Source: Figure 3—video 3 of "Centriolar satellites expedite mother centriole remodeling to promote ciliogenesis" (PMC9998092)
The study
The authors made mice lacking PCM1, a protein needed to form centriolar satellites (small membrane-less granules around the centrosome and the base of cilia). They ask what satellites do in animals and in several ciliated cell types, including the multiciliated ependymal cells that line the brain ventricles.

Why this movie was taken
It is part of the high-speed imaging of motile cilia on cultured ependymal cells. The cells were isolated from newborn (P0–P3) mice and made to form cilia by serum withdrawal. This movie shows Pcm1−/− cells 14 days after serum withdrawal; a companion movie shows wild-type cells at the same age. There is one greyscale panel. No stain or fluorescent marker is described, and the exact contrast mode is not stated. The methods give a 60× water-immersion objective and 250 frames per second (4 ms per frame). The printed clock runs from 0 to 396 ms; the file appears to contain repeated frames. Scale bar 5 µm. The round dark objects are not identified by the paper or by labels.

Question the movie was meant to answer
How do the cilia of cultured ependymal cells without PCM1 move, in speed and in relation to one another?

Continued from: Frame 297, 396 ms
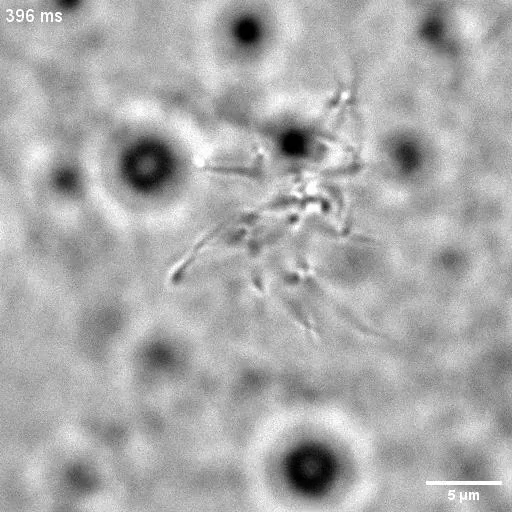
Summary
Motile cilia beat because axonemal dyneins slide microtubule doublets. The orientation of the basal foot sets the stroke direction [PMC4204823], and flow can align cilia from mouse ependyma [PMC7790191]. This PCM1-deficient cell, probably a single multiciliated ependymal cell, has built many cilia by day 14, and they beat throughout the 396 ms. Shafts sweep through large angles within the first 20 ms. One group of near-parallel cilia reaches out from the tuft most fully near 12, 68, 124, 186, 246, 304 and 366 ms, with upright-looking spots between reaches. Other groups gather, splay or rise at similar intervals but along other axes. Long shafts curve (280–284 ms), as expected of active bending. A few cilia run slower, near 14–15 Hz. At the tuft's edge an outlying pair separates, kinks and closes up about every 60 ms. At 396 ms the cilia are still beating, so dynein-driven motility does not strictly require PCM1.

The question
The cilia of this cell beat at about 16–17 Hz: whole postures of the tuft recur about every 60–64 ms and the sideways reach about every 59 ms. Individual cilia could not be followed through whole cycles, so this is mainly a group estimate. Neighbours within a group often move together (124–132, 244–248, 304–308 ms), but the tuft has no common direction, as the diverging shafts at 120, 236 and 328 ms show. Nor is timing fully locked: a lone sideways shaft leads its group at 44 and 112 ms, lags it near 316 ms and leads again at 384–396 ms.

The wild-type companion at the same age beats at about 44 Hz, with most shafts lying along one axis and sweeping back and forth. This mutant cell is therefore less than half as fast and much less aligned. A second mutant recording, at 16 days, is mostly near 20 Hz. Published mouse ependyma averages about 22 Hz at room temperature and 34 Hz at 37 °C [PMC9178357], so temperature matters. It is not stated here, and one cell of each genotype at day 14 cannot establish the size of the effect.

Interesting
1. Timing drifts between groups. The sideways reach follows the fullest gathering of the lower bundle by about 18 ms near 50–68 ms but only about 5 ms near 361–366 ms, and two or three single cilia repeat only about every 68–70 ms. Coupling between neighbours may be too weak to lock cilia with slightly different natural rates. I am moderately sure of the drift, since cilia were matched by place and heading at 4 ms steps, and unsure of the cause. Longer recordings with individually tracked cilia, with and without imposed flow or raised viscosity, would test it.

2. Groups keep a similar tempo but beat on different axes, unlike the wild-type companion. Misaligned basal bodies would explain it, but bases are not visible here. Staining basal feet and rootlets in filmed mutant and wild-type cells would test it.

3. The outlying structure is probably two cilia. They cross clearly at 296–312 ms, and a second bright end comes and goes about every 60 ms. The other end hardly moves, except for a shift of about half a micrometre around 288–328 ms that then reverses, which fits a loosely held tip better than a fixed base. The rhythm is clear, the anatomy less so. A membrane label with fast volumetric imaging would show the bases, and cutting any tether should free the tip.

